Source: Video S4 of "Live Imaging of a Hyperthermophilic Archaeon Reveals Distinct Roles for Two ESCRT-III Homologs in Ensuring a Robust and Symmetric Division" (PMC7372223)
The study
The authors built a heated chamber for a fluorescence microscope to film living Sulfolobus acidocaldarius, an archaeon that grows in hot acid, and ask what two related ESCRT-III proteins, CdvB1 and CdvB2, do in its cell division.

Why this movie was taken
To compare individual cells of three strains. Rows, labelled at left: MW001 (the background strain, control), Delta cdvB1 (cdvB1 gene deleted) and Delta cdvB2 (cdvB2 gene deleted). Each row has three side-by-side crops, apparently separate example cells chosen by the authors; neighbouring cells enter some crops. Greyscale signal is most likely Nile Red, a membrane dye, used alone for this type of measurement; no DNA marker is apparent. Cells were held under a soft Gelrite pad at, most likely, 75°C and imaged with a 60x air objective plus 1.5x magnification. Frames for such measurements were taken every 30 s to 1 min; the exact interval here is not stated and no clock is printed. Scale bar 1 µm.

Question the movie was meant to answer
How does each cell's shape change over time, and does the outcome differ between the three strains?

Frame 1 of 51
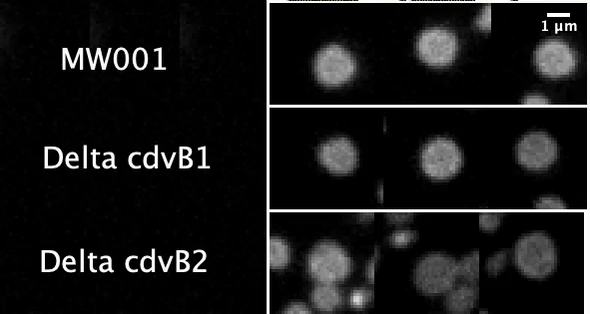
Sulfolobus divides with an ESCRT-III machine, related to the one that cuts membrane necks in eukaryotes, and all nine featured cells appear to be waiting before that step. Each is a single rounded body roughly 2 µm across, with no clear furrow. The cell has one membrane, built of lipids that withstand hot acid, inside a protein S-layer coat, so division must narrow this envelope at mid-cell and then sever it.

In earlier work, CdvA and CdvB form a ring at mid-cell, CdvB1 and CdvB2 join it, and the proteasome then destroys CdvB, freeing the remaining polymer to constrict. By deleting either partner, the experiment asks whether each is needed to start the furrow, place it, keep it closing or make the final cut. The membrane dye reports only cell outline, so ring assembly and DNA segregation stay hidden.

The MW001 and Delta cdvB1 cells look alike at this point. The Delta cdvB2 cells look slightly larger, one a little oval, and they sit among neighbours of very uneven size, including small bright bodies. Those could come from earlier faulty divisions, but could equally be dying cells, debris or cells out of focus, and crowding alone proves nothing.

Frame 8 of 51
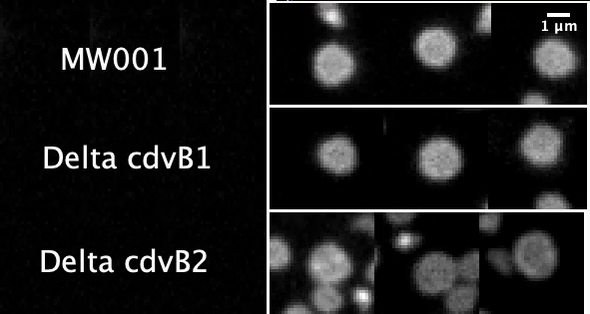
All nine featured cells are still in the phase before constriction: each keeps one rounded body of nearly constant width, with no lasting indentation at mid-cell. Deleting either gene has therefore produced no visible shape difference yet. A round outline doesn't mean an idle division machine, because a CdvA/CdvB ring could be assembling, or waiting for the proteasome to remove CdvB, without bending the envelope. The third Delta cdvB1 cell shifts slightly and brightens along with its neighbour, so focus or dye level explains this better than a division step.

The small bodies now tell us more. Beside the third Delta cdvB2 cell, a dim one changes position and orientation between frames before lying against the cell, so it is a loose or perhaps tethered particle rather than a bud growing out of it. A small bright body also appears near the first MW001 cell, which weakens the earlier suggestion that such bodies mark faulty division in the mutant.

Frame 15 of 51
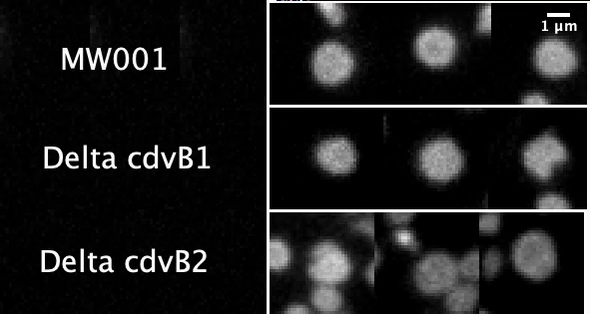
The third Delta cdvB1 cell has begun to deform in a way that looks like the start of division, so CdvB1 is probably not needed to begin furrowing. Its round outline flattens on one flank, and within a few frames a sharp notch cuts in there. The opposite flank only flattens or dips slightly, leaving two unequal-looking lobes, and the notch deepens little over the last frames.

If this is a furrow, CdvB2 and the remaining Cdv proteins are probably pulling the membrane and S-layer inward, but unevenly around the cell. A tilted ring seen in projection could look the same, and a local collapse of the envelope isn't excluded until the furrow progresses. One cell can't show that the asymmetry comes from the deletion.

The first Delta cdvB2 cell is also changing. In the last two frames one end dims into a shoulder while the rest of the body stays bright, which may be an off-centre furrow starting, although a tilt or a cell lying over it could look similar so far. The other seven cells show no lasting furrow. The dim body by the third Delta cdvB2 cell now lies apart from it, strengthening the view that it is not a bud.

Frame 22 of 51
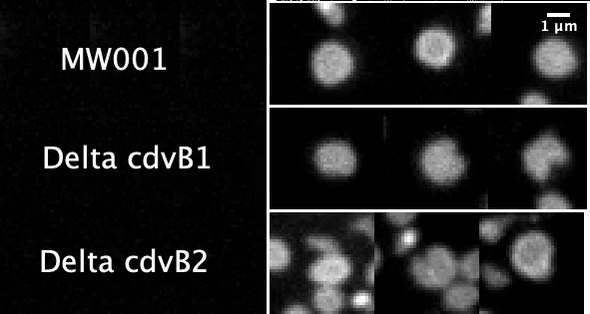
The first Delta cdvB2 cell now constricts far off-centre, the clearest sign yet that furrow placement goes wrong without CdvB2. The dim shoulder at one end is cut in from one side and opens within about three frames into a dim, curved lobe that stays attached to the main body at its other end. Meanwhile the main body shrinks from a round outline to a flatter one, as expected if the lobe was part of it. The Cdv polymer that remains, CdvB1 included, can therefore still constrict, though probably in the wrong place. In the middle Delta cdvB2 cell a slight cleft appears toward one side in the last frames, and the third develops a flattened, slightly dented flank, possibly early off-centre furrows too.

A second Delta cdvB1 cell, the middle one, furrows as well, supporting the idea that division can start without CdvB1. A small nick appears on one flank early in this interval, sharpens and persists, while the opposite side stays rounded. The third cell's notch also persists, somewhat deeper and wider, which favours slow, uneven constriction over sudden envelope collapse. A tilted ring could also look one-sided, and without a dividing MW001 cell for comparison the one-sidedness can't be attributed to the deletion. The MW001 cells remain unfurrowed.

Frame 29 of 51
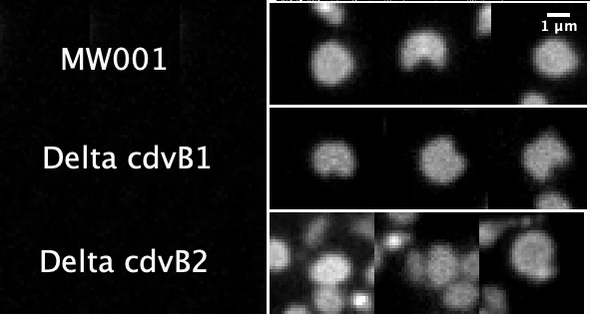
The middle MW001 cell now divides, giving the comparison that was missing. It stays round, then within about four frames a deep, one-sided notch opens near its middle and leaves two similar lobes. One-sided ingression is therefore not peculiar to Delta cdvB1; a tilted ring or uneven pull could produce it in either strain.

All three Delta cdvB1 cells now carry indentations, the first having slowly gained a shallow one near its middle, but the notches of the older two stop deepening and begin to look shallower. Losing CdvB1 may slow or stall constriction after it begins, although one control is thin evidence.

Two Delta cdvB2 cells divide unequally. The first releases its curved, dim lobe, which had stayed hinged to it and now drifts away as a small separate body, about a quarter of the main body's area in projection. In the middle cell, the cleft deepens until a dim side body parts from a main body that has narrowed from round to oval, which a neighbour merely sliding away would not explain. The cuts were completed without CdvB2, but far from mid-cell, so CdvB2 probably helps keep the furrow central. The daughters' dimness could mean thin or poorly held cells; the dye can't say what they contain. The third keeps its off-centre dent, with a small lobe at one corner.

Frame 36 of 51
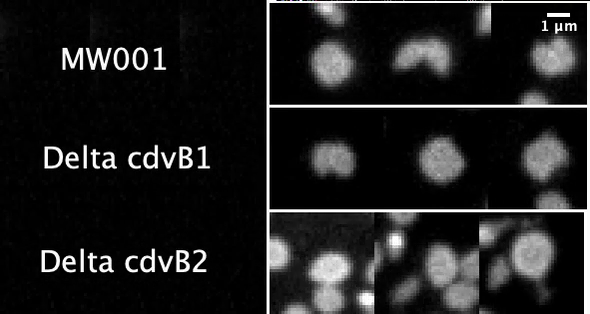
Furrows now part ways between strains: the middle MW001 cell keeps dividing, while the middle Delta cdvB1 cell gives up. In MW001 the notch widens and the two similar lobes swing apart around a curved, still continuous bridge, so the final cut hasn't been made. The third MW001 cell starts a small notch on one flank.

The middle Delta cdvB1 cell gradually loses its notch and rounds up as one body, and the third cell's notch becomes shallower. The remaining polymer probably starts constriction but can't hold or complete it, letting the envelope relax. The first still furrows, slightly deeper, so failure isn't uniform.

In the third Delta cdvB2 cell, the small off-centre lobe is pinched out from one corner and becomes a dim wisp, still tethered to a main body that rounds up, so this cell too is cutting very unequally, perhaps leaving an emptied remnant. The small daughter of the middle cell drifts freely, confirming that it has separated. Near the first cell, the released body tumbles while a second, similar dim body comes close, and from then on the two can't be told apart. Small daughters are evidently not held by the pad as the large ones are.

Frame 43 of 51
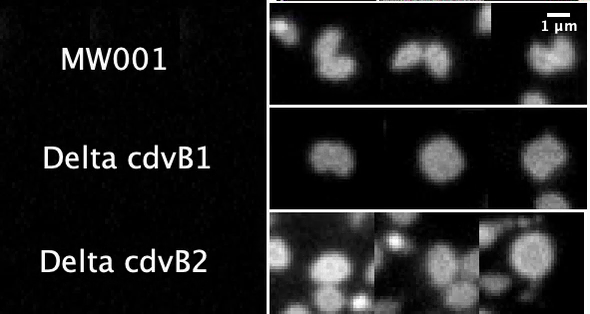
All three MW001 cells are now dividing, so with both partners present constriction runs near mid-cell and keeps going. The first goes from a small nick to deeply cleft within about four frames, then opens into two similar lobes joined along one side. The middle cell, by contrast, barely advances: its two lobes keep almost the same spacing, joined by a bridge that dims only slightly, so its final cut is slow or hidden by lobes that touch. The third cell's notch deepens more gradually. The Cdv polymer is probably still narrowing the neck in these cells.

The Delta cdvB1 cells make no comparable progress. The middle one stays round and the third keeps an angular outline without a clear furrow. The first stops deepening and looks shallower in the latest frame, though one frame doesn't prove regression. This strengthens the case that losing CdvB1 impairs sustained constriction more than its start.

The main Delta cdvB2 bodies hold their shape with no new furrow. The wisp by the third hangs from one point by a thin stalk and gathers into a small, dim body at its end, as a remnant of an unequal cut would while its neck is still closing.

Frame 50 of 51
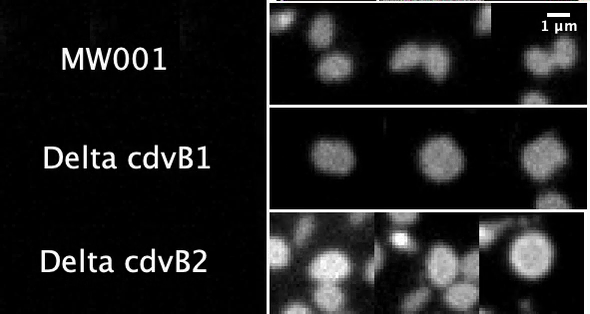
The first MW001 cell completes division, the clearest separation so far. Its lobes meet at a narrow neck, then part between one frame and the next into similar-sized daughters, with a dark gap that persists. The Cdv polymer has presumably closed the neck to scission, and the freed daughters become smooth ovals. The third cell narrows to a short neck between two lobes that move steadily apart. The middle cell's lobes remain in contact at the same spacing; scission may lag there, or separated daughters may still touch.

The first Delta cdvB1 cell loses its notch and becomes a smooth oblong, confirming the regression suspected earlier. The middle stays round and the third angular, so none of the three divides here. CdvB1 therefore seems to help constriction persist to completion.

The main Delta cdvB2 bodies hold steady. The stalk to the third cell's remnant fades and the small body moves away, so it is now detached. Having been followed from a lobe on that cell, it is best read as the minor product of a very unequal division.

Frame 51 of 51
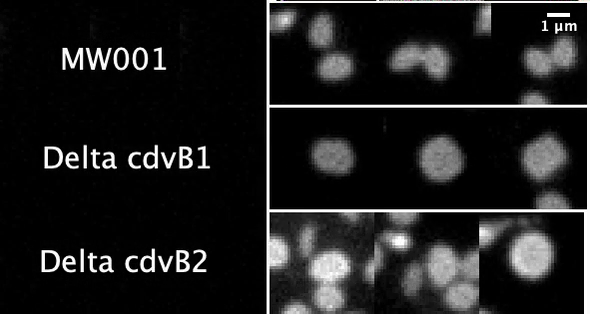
The system barely changes over this last interval, so the outcomes already reached hold. The first MW001 cell's daughters stay apart as two similar-sized bodies, supporting true scission. The third MW001 cell's neck dims a little more, and the middle cell remains a pair of lobes in contact; whether either neck is cut can't be resolved with a membrane dye at this scale.

The three Delta cdvB1 cells remain single, and the first keeps its smooth outline, so its lost furrow isn't a one-frame flicker. Together they suggest that the polymer can begin bending the envelope without CdvB1 but can fail to hold or finish the constriction, though a later second attempt would fall outside this movie.

In Delta cdvB2, the small body has left the third cell's surroundings and a dim body beside the middle cell shifts again, so both are loose, while the large bodies stay put. Unequal, off-centre division is the reading that fits all three cells, suggesting that CdvB2 helps position the furrow, but three chosen cells can't establish how often this happens.

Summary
Sulfolobus divides by assembling a Cdv (ESCRT-III) polymer at mid-cell; in earlier work, removal of CdvB freed CdvB1 and CdvB2 to constrict the membrane and S-layer (PMC11796394). The dye shows only the resulting cell shape. There is no clock, so times are frame numbers.

All nine cells begin as single rounded bodies, about 1.7 to 2 µm across. The middle MW001 cell furrows from frame 27, the third from about 34, and the first from about 37. All become two similar lobes, and the first clearly separates at about 46.

Delta cdvB1 cells also indent: the third from about frame 10, the middle from 16, the first from 23. Their notches stall and then fade, by about 36 in the middle cell, 43 in the third and 46 in the first, leaving single bodies.

Delta cdvB2 cells cut off-centre. The first forms a dim end lobe from frame 15 and the middle a side lobe from about 21; both are released at about 27. The third pinches out a much smaller corner lobe, which hangs as a wisp and detaches at about 45. The large bodies stay put while the small products drift.

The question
The movie largely answers for these example cells: the outcome differs between strains. MW001 cells constrict near the middle into similar lobes (frames 29, 43, 51), although scission is resolved only in the first. Delta cdvB1 cells start furrows (15, 29) but lose them and remain single (43, 51), so CdvB1 appears to help constriction persist to completion. Delta cdvB2 cells divide unequally (22, 29, 36), suggesting that CdvB2 helps place or hold the furrow centrally. This is clearest in the first two cells, where the main body shrinks as its lobe leaves. Three chosen cells per strain show possible outcomes, not their frequency: in the paper's wider-field movie other Delta cdvB1 cells do go on to form paired lobes, so failure is not universal. No Cdv protein is visible.

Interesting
1. MW001 furrows often look one-sided (frames 29, 43), so ingression may be uneven around the ring. In other live imaging of this species, about 20% of cells furrowed from one side (PMC8383144). I am confident of the shape but unsure of the cause, since a tilted ring could look similar. Fast three-dimensional imaging with labelled CdvB1 or CdvB2 would test this.

2. Delta cdvB1 furrows last roughly 20 to 35 frames and then relax, whereas the first MW001 cell goes from first nick to separation in about nine. The envelope can therefore recover before scission. I am confident about the regression in the first and middle cells, less so in the third, which stays angular. Imaging labelled CdvB2 would show whether the polymer disassembles first; longer movies would show whether cells try again.

3. The small daughters in Delta cdvB2 look much dimmer than their siblings and drift free of the pad. They may be minicells lacking DNA, but thinness or focus could also explain the dimness, so confidence in that is low. DNA staining, lineage tracking and volume measurements before and after each event would help.

